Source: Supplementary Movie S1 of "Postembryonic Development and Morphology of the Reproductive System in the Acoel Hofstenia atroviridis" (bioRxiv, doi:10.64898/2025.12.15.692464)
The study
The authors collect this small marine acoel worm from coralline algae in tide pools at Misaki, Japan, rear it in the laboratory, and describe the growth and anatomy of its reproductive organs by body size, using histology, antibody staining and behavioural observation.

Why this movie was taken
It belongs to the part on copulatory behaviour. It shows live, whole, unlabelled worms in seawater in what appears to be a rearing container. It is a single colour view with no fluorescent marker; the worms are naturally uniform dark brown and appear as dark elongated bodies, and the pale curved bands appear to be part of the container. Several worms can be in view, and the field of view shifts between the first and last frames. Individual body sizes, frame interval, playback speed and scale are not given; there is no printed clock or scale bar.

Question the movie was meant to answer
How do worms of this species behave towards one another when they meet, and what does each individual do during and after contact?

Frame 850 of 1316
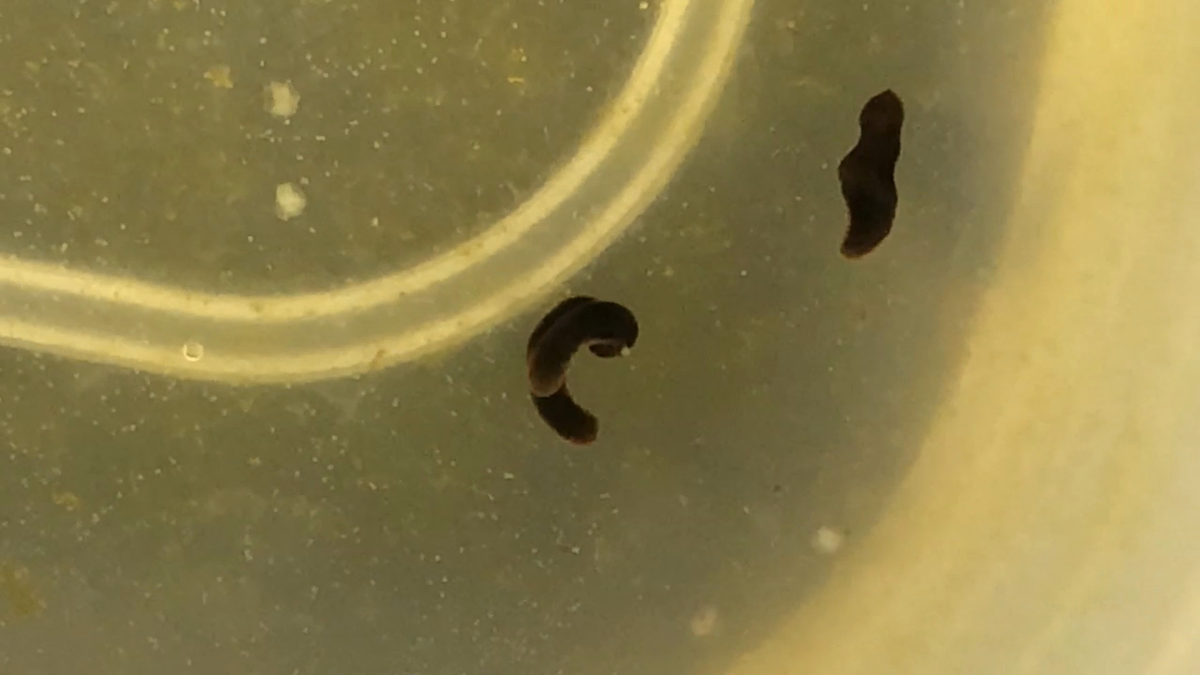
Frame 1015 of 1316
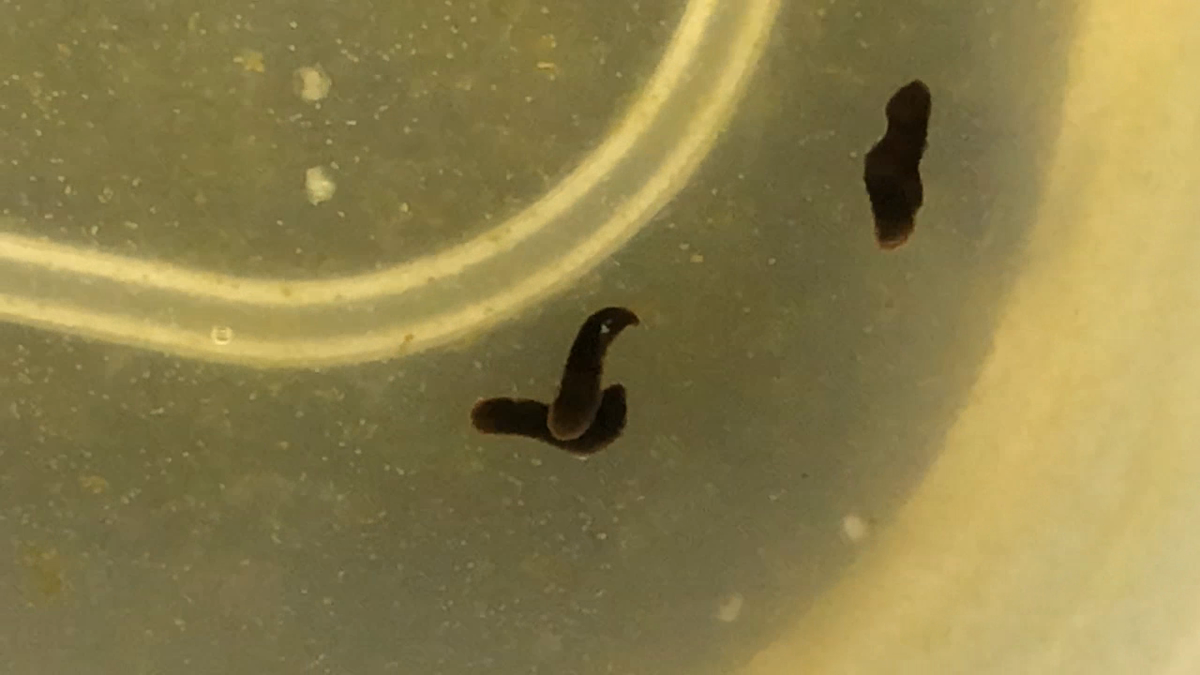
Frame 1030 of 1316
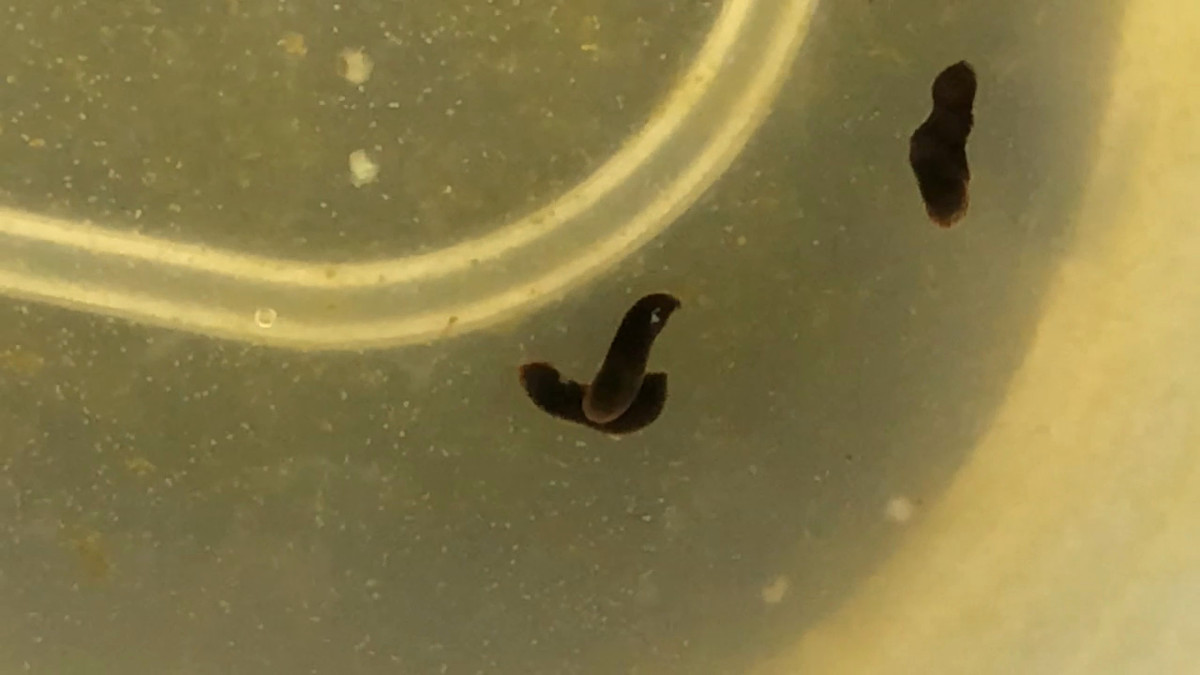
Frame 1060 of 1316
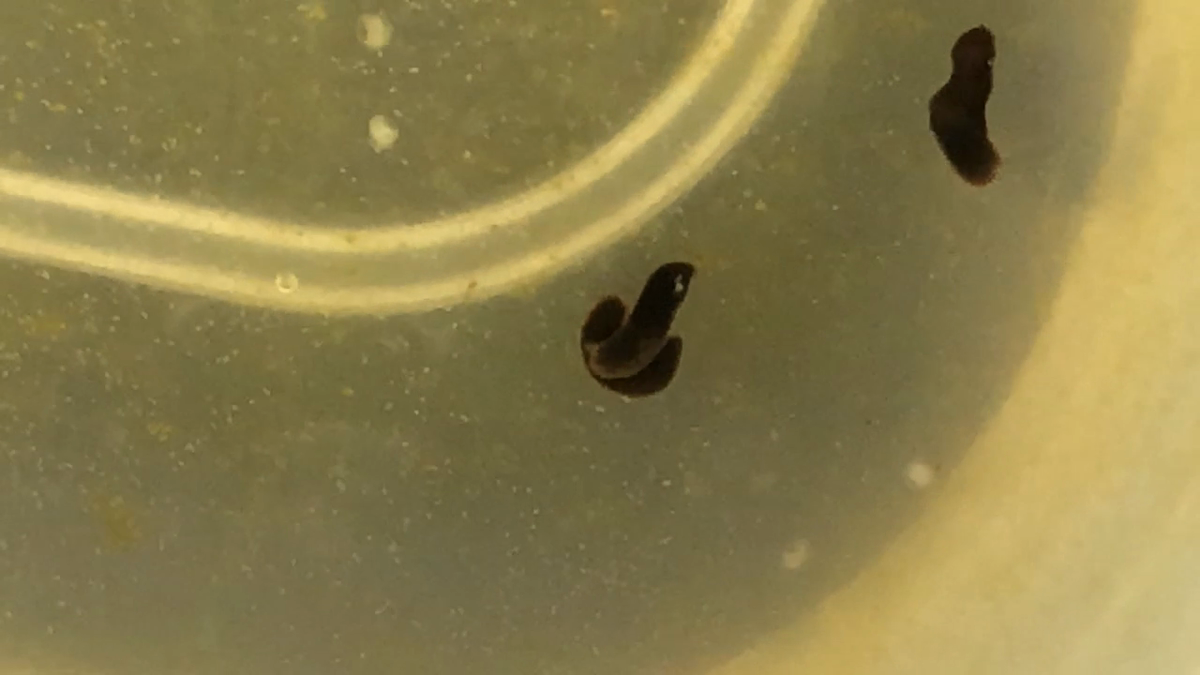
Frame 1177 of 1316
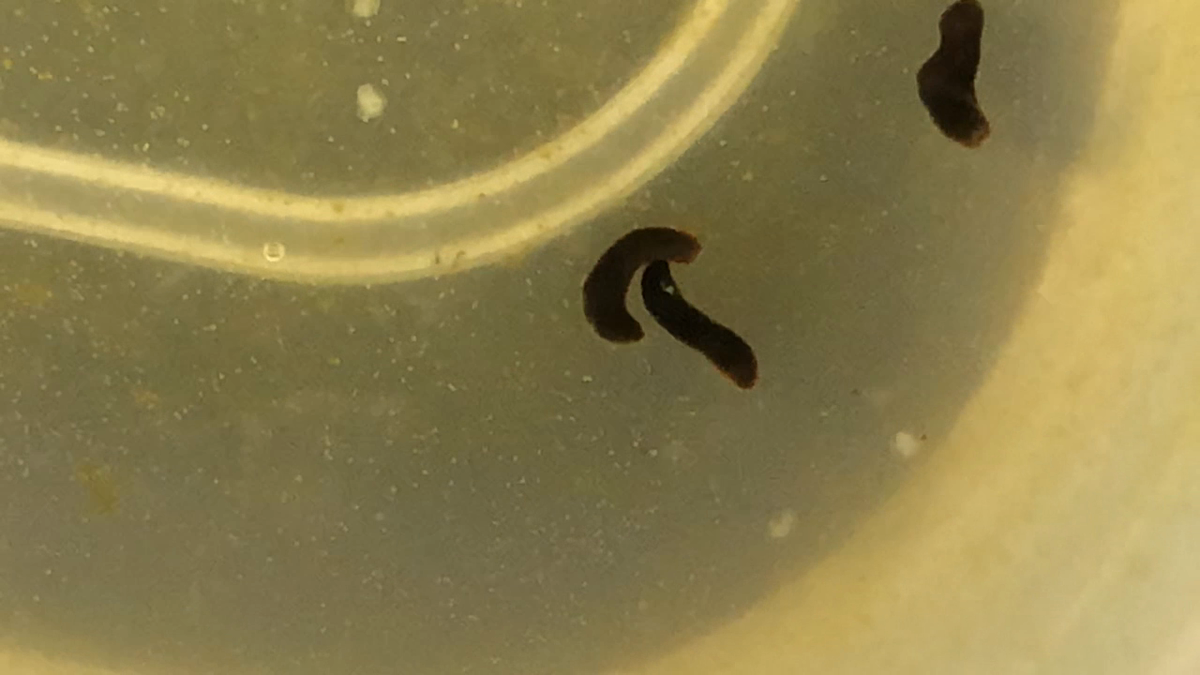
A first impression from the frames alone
A white speck is uncovered on one worm's tail where its partner's head had lain, and rides with that tail. Seen: no such speck was visible on this tail before the coil. As the partner's head slides off the ring, a bright spot appears at the tail (clear by 789). It looks small at the body edge until about 902, larger and irregular at 939-1014, and is still on the tail at 1177. Its position changes relative to fixed marks on the dish floor and follows the tail, so it is not the stationary pale reflection seen earlier. Established: the male organ in Hofstenia is anterior, and the related H. miamia injects sperm through the skin, with a sperm packet left outside after a failed insemination. Inference: the speck could be spilled sperm, mucus, a wound or extruded tissue at an injection site, or debris. It would be the only visible candidate trace of transfer in the movie. The larger look after 902 may only reflect the tail turning its marked face into view.

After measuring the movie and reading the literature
White patch, labelled semen, on mating worms' tails
After two worms uncoil from their mating ring, a white patch sits on one worm's tail where its partner's head had been, and the source paper already shows this patch, in frames from this same movie, and labels it semen, although nobody has tested what it contains.

Two Hofstenia atroviridis coil head-to-tail, hold a ring and separate. The first reader saw a white speck uncovered on one tail where the partner's head had lain, and offered semen, mucus, a wound or debris.

First, what cannot be tested here: the content of the speck. No stain or section of it exists in the movie or in the passages of the paper I read, and the stab itself is not visible.

The observation holds, for one event in one movie. The site is covered until about 757; a white edge appears at 763-769, is clear by 778-790, and rides with the tail until about 1207. A white-spot detector hit 67 of 90 kept frames at 916-1185, against 1 of 100 before frame 300, 0 of 150 during the ring, and 0 of 439 on a third worm nearby. It hit only 1 of 55 at 751-915, because it ignores the body edge; two edge-tolerant versions failed or were weak. The uncovering therefore rests on the eye. Whether the speck was on the tail's hidden underside before coiling is not fully excluded.

It is not the only candidate trace, as the reader thought: by eye the partner carries pale or white spots too.

In Movie 2 one ring partner has a similar spot on its tail, again by eye; the detector was not specific there. One result counts against a simple story. The newcomer, outside the ring, carries a bright blob at its tail tip before any filmed head contact. I first took it for a dish mark, but it moves about 22 px relative to the dish, so it belongs to the worm. Its mating history before filming is unknown.

Semen left outside at the stab site remains the best explanation, at about 80%. The male opening lies just behind the mouth, so a head over a tail puts it in the right place, and both partners should receive a deposit. Wound material, alone or mixed in, and mucus or debris remain open.

The paper already reports this. Figure 5A is cut from this movie and its arrowheads mark this speck and a spot on the partner, with the legend 'semen reciprocally transferred between mating partners'. Supplementary Figures S1-S3 show no mating. In H. miamia an externally released packet was recovered and shown to be sperm. The finding is the authors' own. What remains is a check: stain such patches, on mated and isolated worms, for sperm.

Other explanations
Extruded tissue or a wound plug, alone or mixed with semen: about 10%; expected at the same place and time. A notch in the body edge at the speck site is visible at 1195-1222, and the Movie 2 newcomer has a notch at 151-361 before its blob shows; a notch could be a wound or just a skin fold. Mucus or stuck debris: about 9%; the newcomer's blob makes this more likely than I first said, and white dish particles are common. Specular reflection: about 1%; the patch keeps its shape and rides with the tail, unlike the dim sliding patch seen earlier.

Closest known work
Source preprint 10.64898/2025.12.15.692464 (opened): same speck, same movie, labelled semen; nothing about it is left as new. PMC13004597 (opened, passages): H. miamia, one failed insemination released a 0.6-mm packet outside the partner, recovered and shown to be sperm; same genus, but tested and called a failure. PMC1934903 (NOT opened, abstract only): hypodermic transfers in a sea slug. Left as new: at most the untested remark that a Movie 2 worm outside the ring also carries a bright tail blob.

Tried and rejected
My first draft called the newcomer's bright mark in Movie 2 a dish mark; tracking refuted that (a first automatic attempt in a check jumped between features and was discarded). Reflection: rejected. Present before coiling: not seen in enlarged frames 1-262, but that tail's underside was not always in view, so prior presence there is not fully excluded. Edge-tolerant detectors: failed or weak. Movie 2 detector: not specific. Registration to the dish in the main movie was too rough after about 1006 to be used.

